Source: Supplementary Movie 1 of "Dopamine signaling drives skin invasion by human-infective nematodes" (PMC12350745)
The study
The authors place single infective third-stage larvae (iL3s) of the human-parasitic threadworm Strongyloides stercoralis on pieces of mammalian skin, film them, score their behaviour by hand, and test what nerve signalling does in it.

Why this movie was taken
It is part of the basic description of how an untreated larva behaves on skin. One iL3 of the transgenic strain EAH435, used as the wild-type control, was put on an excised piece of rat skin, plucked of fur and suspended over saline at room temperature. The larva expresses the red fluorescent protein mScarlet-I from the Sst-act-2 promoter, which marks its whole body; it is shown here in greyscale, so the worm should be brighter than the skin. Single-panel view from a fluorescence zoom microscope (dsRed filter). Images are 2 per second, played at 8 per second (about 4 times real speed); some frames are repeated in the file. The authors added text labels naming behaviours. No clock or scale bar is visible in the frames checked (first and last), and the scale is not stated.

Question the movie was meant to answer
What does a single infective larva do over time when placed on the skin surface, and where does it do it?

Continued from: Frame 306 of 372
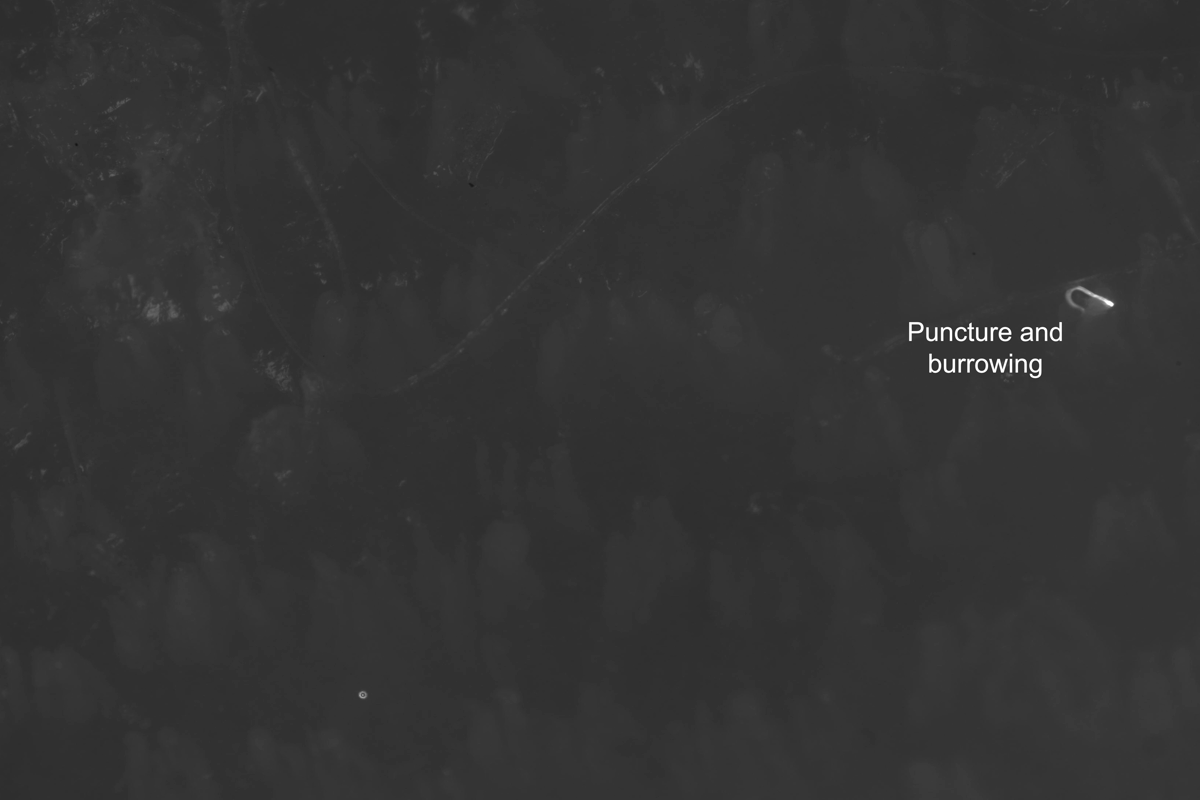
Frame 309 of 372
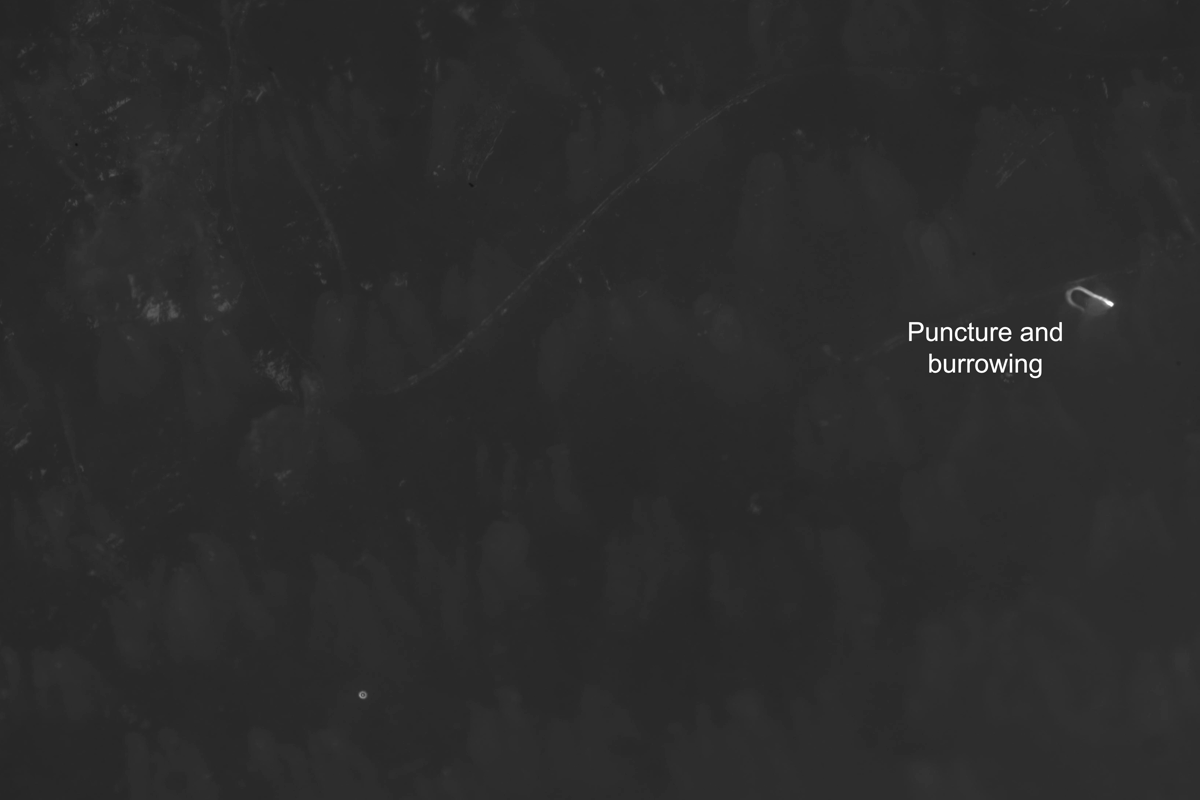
The larva keeps its hold without visibly advancing. Its bright, straight front, the broad hook behind it and the tail curled back toward the front all stay in place through this short interval, probably one to one and a half seconds. This is brief compared with the seconds over which its rear reshaped before, so it may be a pause between bending waves or steady muscle tone holding the posture; repeated images could also add to the stillness.

The static hook shows no new thrust reaching the head, although small pushing movements below the surface would be hidden. The visible body length and the faint glow beside the front are unchanged, so nothing suggests deeper entry or release. The slight dimming affects the whole skin, so it is not a sign of the larva sinking. The authors' "Puncture and burrowing" score continues, which fits a larva that can stay anchored without continuous large body movements.

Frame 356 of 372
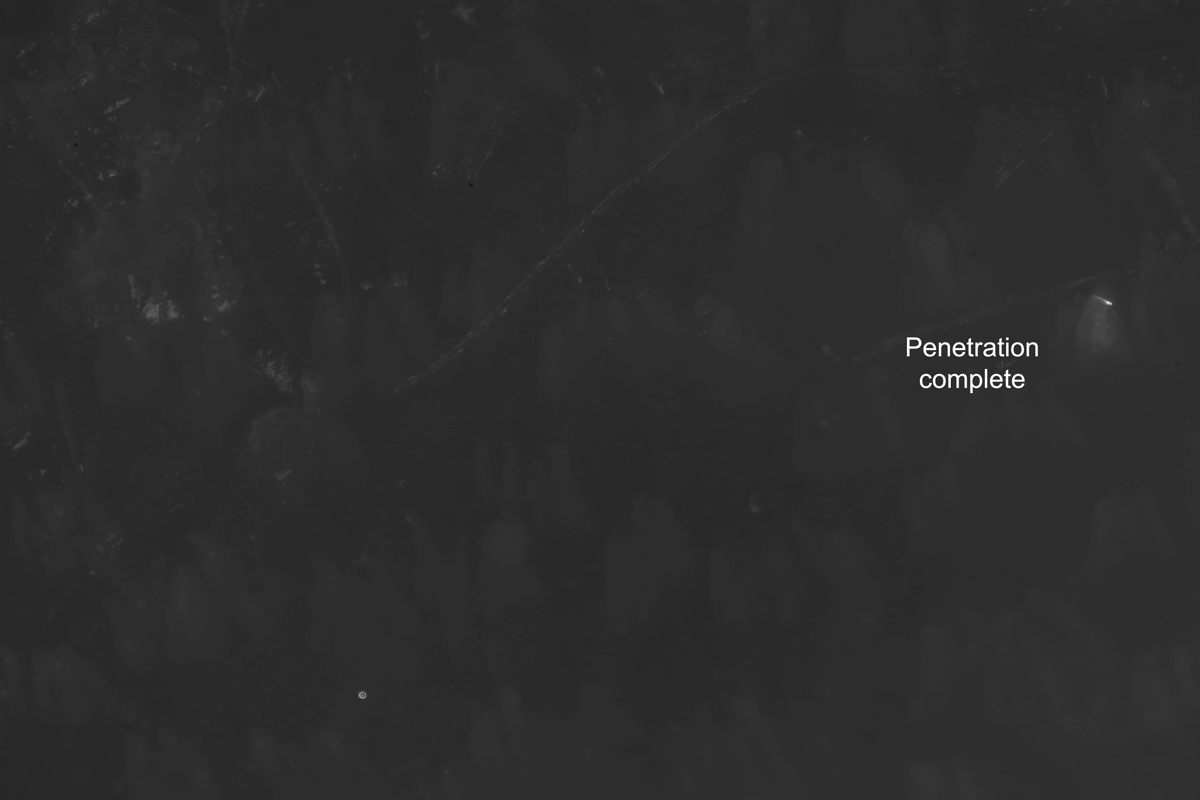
The larva now enters the skin: its body feeds steadily through the fixed puncture until the authors score "Penetration complete". The curled tail is drawn around the hook first, the hook then disappears, and the straight part shortens toward the entry point over about 19 seconds, losing roughly two per cent of a body length each second. The exposed rear follows the curve it already held, without large new bends, so pull from body-wall muscles in the buried front probably now does most of the work.

As visible length falls, the glow beside the puncture brightens about fourfold and lengthens away from it to nearly half a body length, lagging a little behind the loss of body outside. My earlier suspicion of a stalled burrow was therefore too pessimistic, or the stall was brief, and the glow is most likely mScarlet-I light scattered from the buried body. It runs at a steep angle to the exposed part, so the larva probably turns just inside the entrance and stays fairly shallow; since the glow is shorter than the body that has gone in, some of it is probably folded or tilted downward. The skin layer cannot be identified.

A short, bright stub remains at the entrance, probably the last of the tail or a part just beneath the surface. Unlike the aborted attempt, this puncture became a lasting entry.

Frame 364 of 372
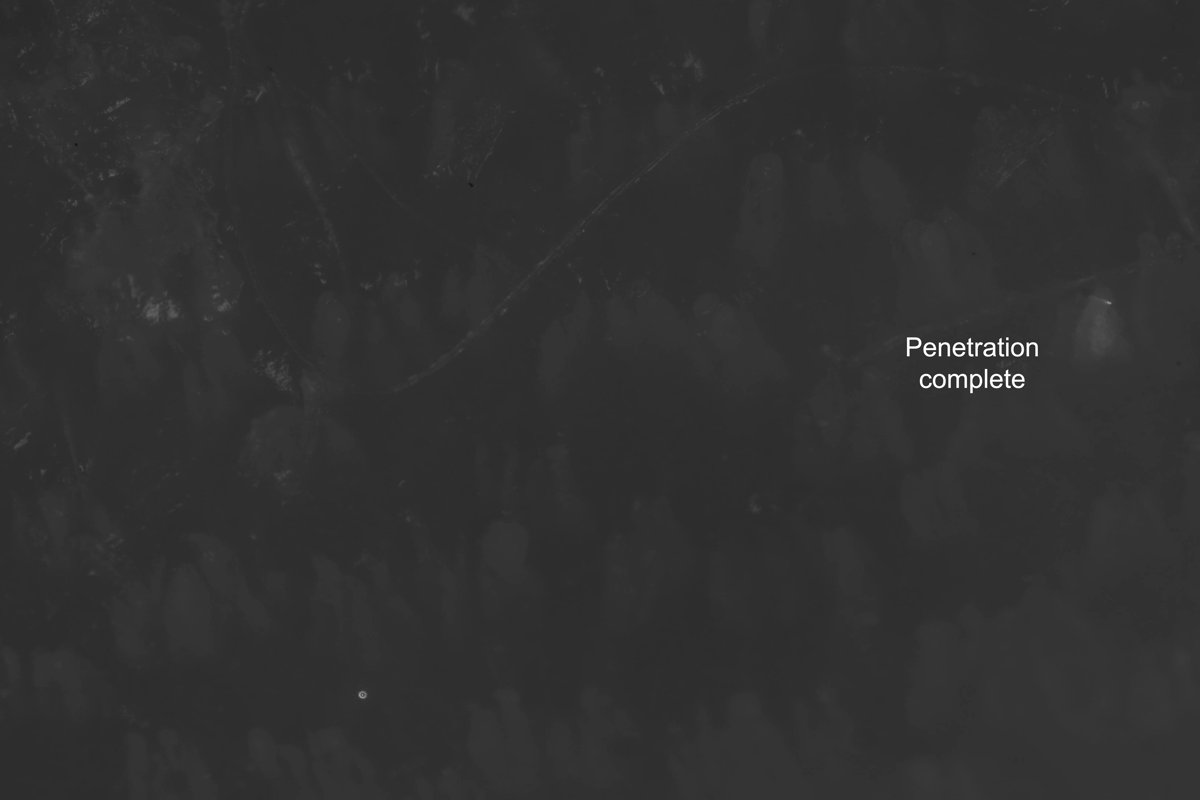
The larva draws what is probably the last of its tail through the puncture, finishing its entry into the skin. The bright stub shortens toward one fixed end and fades over about three seconds, leaving only a faint point at the entrance. Skin brightness flickers from image to image, but the stub's loss is progressive and larger than that flicker. This favours a tail being pulled in over my other suggestion, a stationary body part lying just beneath the surface. With almost nothing left outside to push, body-wall muscles in the buried body must be supplying the pull.

The broad mScarlet-I glow stays beside the puncture and hardly lengthens further. It reaches about half a body length from the entrance, so the front has not travelled far across the skin, and the larva probably lies folded, winding or partly tilted down within that length, with tissue scattering its light. Its posture, depth and any further burrowing cannot be resolved. The authors' "Penetration complete" score continues, and nothing suggests withdrawal.

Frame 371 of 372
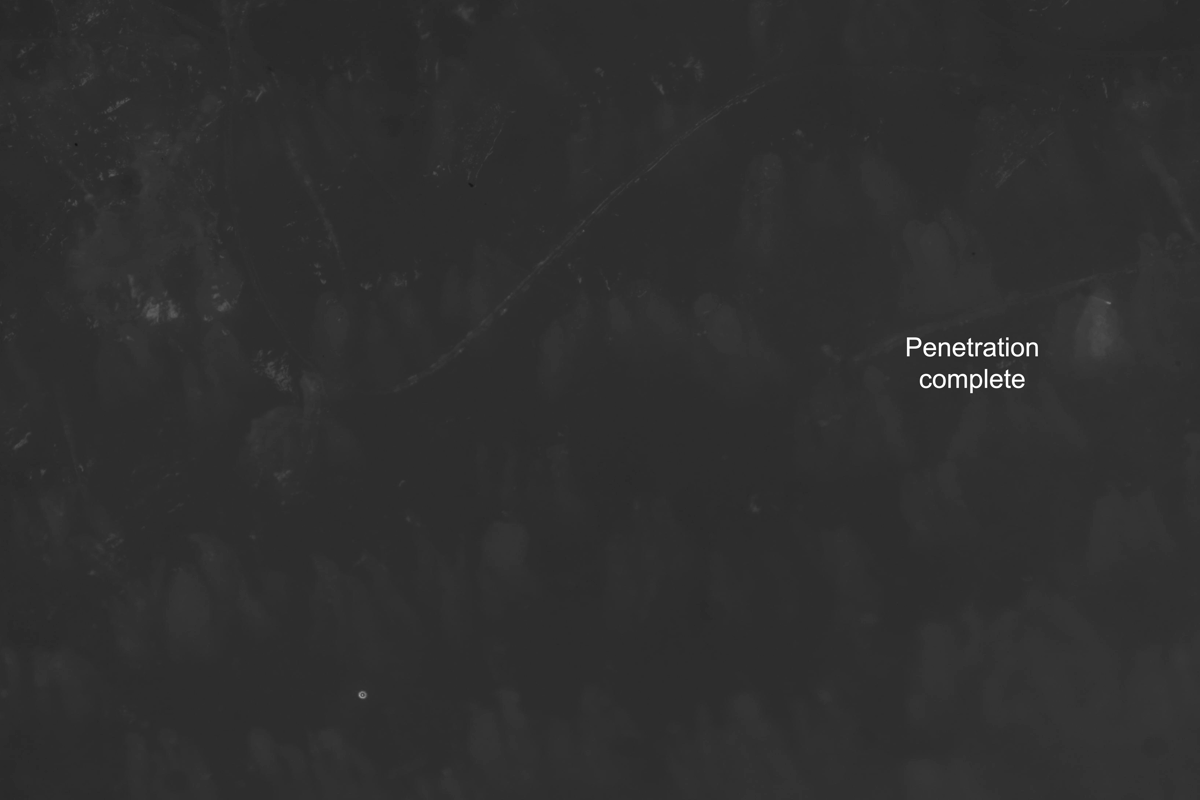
The larva stays in the skin without visibly moving on or backing out. The faint point at the entrance goes on shrinking, to roughly half its earlier brightness after allowing for the flicker of the whole image, so the tail tip is probably still being drawn in slowly. Its mScarlet-I glow keeps the same place and oval outline beside the puncture. Small movements within the tissue would be hidden by scattering.

The glow overlies a fainter oval patch that was already there before the larva arrived, one of many across this skin that are probably hair follicles. The puncture lies at the edge of this patch, so the larva may have entered at or beside a follicle, where the barrier is interrupted. In other work, larvae of the related S. ratti enter rat skin either directly through the keratinised layer or through follicles (PMC10676818). My earlier reading of a turned, shallow path is thus less secure, since the larva's light could simply be filling a follicle, and the overlap could be chance.

Over the whole movie, this larva alternated crawling with five scored pushes. Two became punctures, one abandoned and one completed, so it appears to test several sites before committing.

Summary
The larva explores skin by crawling: its body-wall muscles pass bends tailward with little slip, and head bending sets the path. Entry attempts use the same muscles to press the head against the keratinised layer. Every fifth frame of the file is a repeat, so times here count only the distinct images, at two per second.

The larva began pushing by about 6 s (frame 16), was scored as punctured and head-anchored by 10 s (frame 26), and let go by 31 s (frame 79), its rear sliding backward along its own track. While anchored it flicked its neck from side to side about every three seconds without advancing. It then crawled, turned and made two more unsuccessful pushes before 68 s (frame 170). Two pushes followed on either side of a loose hair, and the last became a puncture at about 96 s (frame 243). Over the next 17 s roughly a third of the body went out of view, progress then nearly stopped while the rear refolded (frames 293–309), and the rest fed in steadily through the same point. "Penetration complete" was scored by 142 s (frame 356), about 46 s after the puncture. The larva had not emerged at the end, about 148 s. Local weakness, force or secreted enzymes might decide whether skin yields; none was measured.

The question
For this one larva, the movie answers clearly what it does and partly where. It alternated crawling (frames 89 and 203) with five scored pushes. Two pushes led to punctures: one was abandoned (frames 26–79) and one ended in complete entry (frames 243–371). It entered roughly five or six body lengths, in a straight line, from its early position, just beyond a hair and at the edge of a faint oval patch. Without a scale, skin histology or depth information, the exact entry structure and final tissue layer remain unknown. Puncture itself is not directly visible and rests partly on the authors' labels. One larva cannot show typical durations or success rates.

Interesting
First, the larva's final mScarlet-I glow fills an oval patch already faintly present before it arrived (frames 89 and 203). It may have entered at or beside a follicle, where the barrier is interrupted. The match is better than at about 97% of other places on this skin, but such patches are common here and the puncture lies at the patch's edge. Confidence is low to moderate. Mapping follicles before filming many larvae, then sectioning entry sites, would test this against chance.

Second, the two punctures looked mechanically different. In the failed one, the neck repeatedly bent and snapped across behind a held tip while the whole body stayed outside. In the successful one, the front became a straight rod, the exposed rear folded and pushed early on, and later it simply followed its existing curve inward as if pulled from inside. Confidence is moderate that the pattern changed, but lower that pulling replaced pushing, because the buried muscles are hidden. Optical sectioning with muscle calcium imaging, or local muscle inhibition, could test it.

Third, in both pushes that became punctures part of the body lay beneath a loose hair (frames 16 and 240), and in the other three it did not visibly do so. A hair overhead might hold the body down and let muscle thrust reach the head instead of lifting or buckling the body. Confidence is low, with five pushes in one larva, and it also slipped under a hair without pushing. Laying fibres over larvae on skin or on gels of controlled stiffness, with touch neurons silenced or intact, would separate bracing from a response to touch.

